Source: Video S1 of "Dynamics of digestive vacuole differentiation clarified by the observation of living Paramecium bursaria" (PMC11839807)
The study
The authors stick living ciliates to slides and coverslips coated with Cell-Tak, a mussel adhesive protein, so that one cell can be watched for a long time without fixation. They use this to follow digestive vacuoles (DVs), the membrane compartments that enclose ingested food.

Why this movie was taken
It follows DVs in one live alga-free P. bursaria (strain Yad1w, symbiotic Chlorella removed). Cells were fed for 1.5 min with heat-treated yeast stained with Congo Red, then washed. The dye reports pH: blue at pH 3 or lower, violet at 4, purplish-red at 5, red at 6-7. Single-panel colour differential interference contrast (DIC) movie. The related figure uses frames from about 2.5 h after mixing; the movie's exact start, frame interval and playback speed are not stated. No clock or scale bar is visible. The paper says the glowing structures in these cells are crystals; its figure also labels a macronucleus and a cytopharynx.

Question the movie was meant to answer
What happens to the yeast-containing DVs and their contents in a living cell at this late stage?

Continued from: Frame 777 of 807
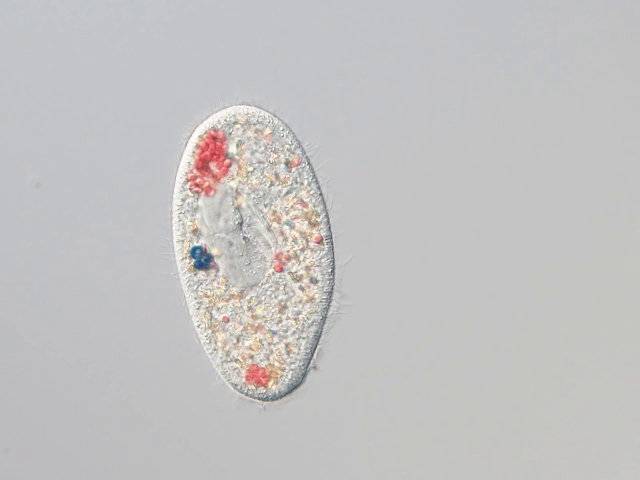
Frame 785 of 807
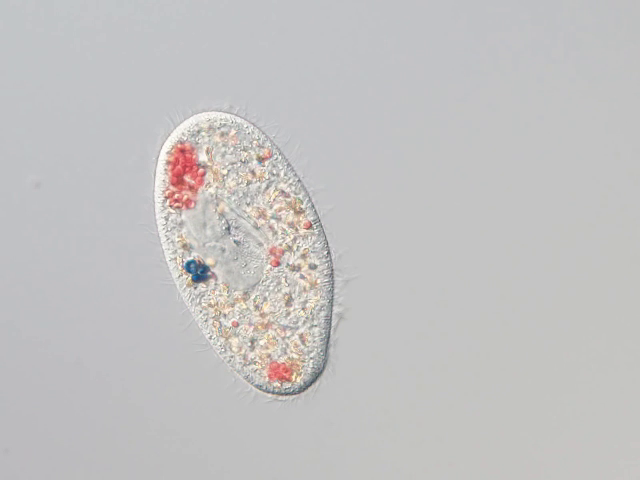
The cell keeps swivelling the same way, by about 14 degrees, but its pivot has moved inward. The acidic DV and the lone yeast on the flank opposite the oral side now shift more than before, and the small yeast group below the cytopharynx moves the opposite way to them. These motions meet at a point near mid-cell, just beyond the rounded end of the macronucleus. The residual Cell-Tak contact therefore probably slipped or now bears on another patch of the underside; the fixed flank patch I proposed no longer fits. Turning about mid-cell could also mean that little adhesion remains and opposing ciliary thrust on the two sides acts as a couple.

The rate is close to that of the previous interval, so ciliary work continues without marked resistance. The end DVs keep their separation, and one rigid rotation also accounts for the scattered yeast, leaving no measurable streaming. The acidic rosette stays at pH 3 or lower, the near-neutral mass remains packed, and no expulsion is visible.

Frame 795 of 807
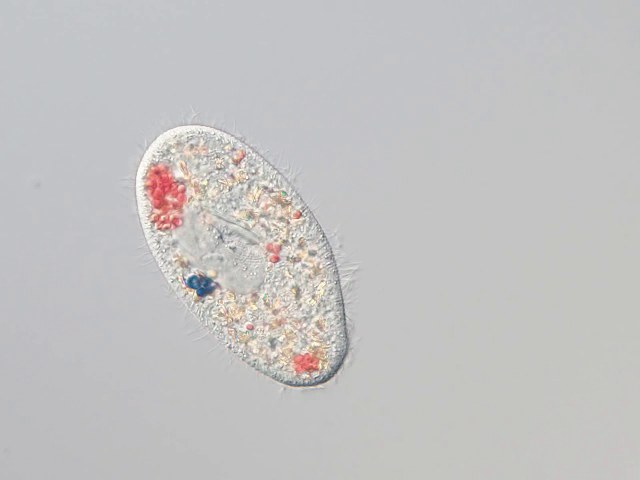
The cell keeps swivelling the same way, by about 14 degrees, but over more frames than the last turn of that size, so it is losing pace. The marginal cilia also stand out more clearly, though they still change pose from frame to frame. The slowing could reflect waning or better-balanced ciliary thrust, or rising resistance at an adhesive contact.

The pivot again lies inside the body but has shifted toward the oral side. The small yeast group below the cytopharynx now moves least, while the acidic DV swings more clearly, placing the pivot between that group and the nearby macronuclear edge. This continued shift, close to the cell's centre, supports a slipping contact or opposing ciliary thrust over a fixed flank anchor.

The end DVs keep their separation, so the cell does not contract. One rotation explains the yeast positions, leaving no measurable streaming. The cytopharynx sharpens, probably through a slight roll or focus change. The acidic yeast remain at pH 3 or lower, the near-neutral mass stays packed with rounded yeast, and no expulsion is visible.

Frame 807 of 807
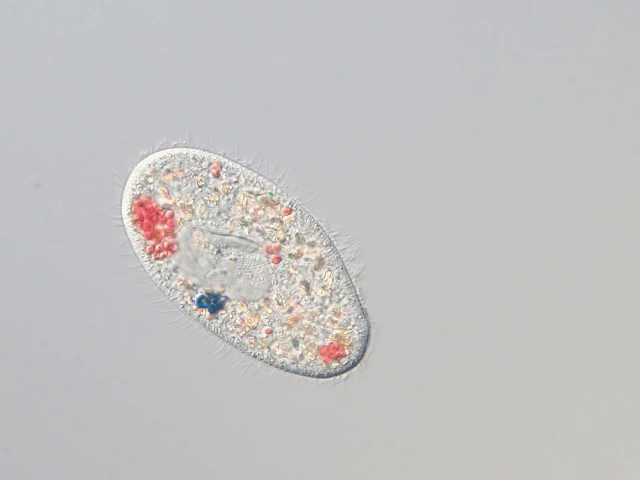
The cell ends the movie still swivelling the same way, by about 14 degrees, but at a lower, nearly even rate. The small yeast group below the cytopharynx hardly moves while everything else circles it, so the pivot has settled there, slightly to the oral side of the cell's centre. A pivot that stays put again allows a small Cell-Tak contact beneath that region, though opposing ciliary thrust could do the same. The cilia still change pose between frames, so they have not returned to rest. The end DVs keep their separation, so the cell does not contract.

Digestion shows no further step: the acidic rosette remains at pH 3 or lower, and the near-neutral yeast stay rounded and packed. Across the movie, DVs moved and pressed together, and one yeast came away from the large DV, but none visibly changed pH or expelled contents from the cell. In a related Paramecium fed stained yeast the same way, acidification was typically seen 5-15 minutes after uptake (PMC13515405). If this cell is near 2.5 h, its acidic DV may have acidified late, stalled or acidified again. The movie cannot separate these.

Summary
This *Paramecium bursaria* keeps yeast from one brief meal in separate DVs, each a membrane-bound compartment with its own chemistry. In other *Paramecium* work, acidosomes acidify young DVs, lysosomes then add hydrolases, and the cytoproct expels residue. Here the DV beside the macronucleus stays at pH 3 or lower and the other clusters near pH 6-7 from frame 1 to 807. Cytoplasmic streaming, which is microtubule-based in this species (PMC2131778), moves yeast and crystals around the nearly fixed macronucleus, most clearly in frames 1-307 and 503-707. The large near-neutral DV lengthens, shortens and shifts along the cell end. Between about frames 445 and 453 a single yeast comes away from its trailing end and is carried off toward the oral-side margin. By frame 707 the DV's other yeast form a nearly continuous mass with the neighbouring cluster.

The whole cell also turns, and its cilia switch on and off with that movement. Marginal cilia hold nearly the same pose until about frame 363, then become active as the cell turns about 43 degrees by frame 485. They settle again by about 540, and resume abruptly at about 748, when the cell slips and then swivels (about 70 degrees in frames 761-807). Ciliary thrust against a yielding Cell-Tak hold is the probable cause. The cell does not visibly shorten and no DV visibly changes pH. Times are frame numbers because the real interval is unknown.

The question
The movie answers the question partly. The DVs persist, move and change shape, and their yeast stay stained and rounded. Differences in DV pH also persist: the acidic DV and near-neutral DVs coexist in frames 1, 435, 503, 761 and 807, with no visible transition. The large DV's contents do not all stay together: one yeast protrudes by 403, still touches at 445, is separate at 453, and lies well away at 605, before it fades from focus by 707. Two near-neutral clusters meanwhile come together (separate at 435, closely apposed at 503, nearly continuous at 707 and 761). Membranes cannot be traced, so neither budding nor fusion is proved. I saw no expulsion from the cell and no clear breakdown of yeast. Dye colour and yeast outlines do not report hydrolase activity or loss of yeast contents, so digestion inside intact walls could go unseen. The movie cannot reveal earlier pH changes.

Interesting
1. The DVs remain asynchronous despite the short feeding pulse (frames 1-807). The acidic DV may have acidified late, stalled or re-acidified. The contrast is clear; its cause is not. Tracking each DV from ingestion, with a ratiometric pH dye and a lysosomal marker, would distinguish these histories.

2. A single yeast leaves the large DV (frames 403-605), and other lone yeast and a small group lie apart (frames 435, 761 and 807). The separation is visible. It may be budding, as algae do in other *P. bursaria* work (PMC8752552), perhaps helped by flow pulling the yeast and the DV in different directions. Early on it may only be movement inside one DV, if the clear area is DV fluid. How the other lone yeast arose is not seen. Membrane labelling with continuous three-dimensional imaging would test this.

3. The cilia are nearly still while the cell holds still and active while it moves (changes at about frames 363, 503-540 and 748). The coincidence is clear; what starts and stops the cilia is not. The slip at 748 leads with the broad, probably posterior, end, so reversed beating is a guess. The final pivot near the yeast group below the cytopharynx (frames 795-807) could be a small slipping contact or opposing thrust on the two sides. High-speed ciliary imaging with a calcium reporter, and contact imaging at the coverslip, would separate these.

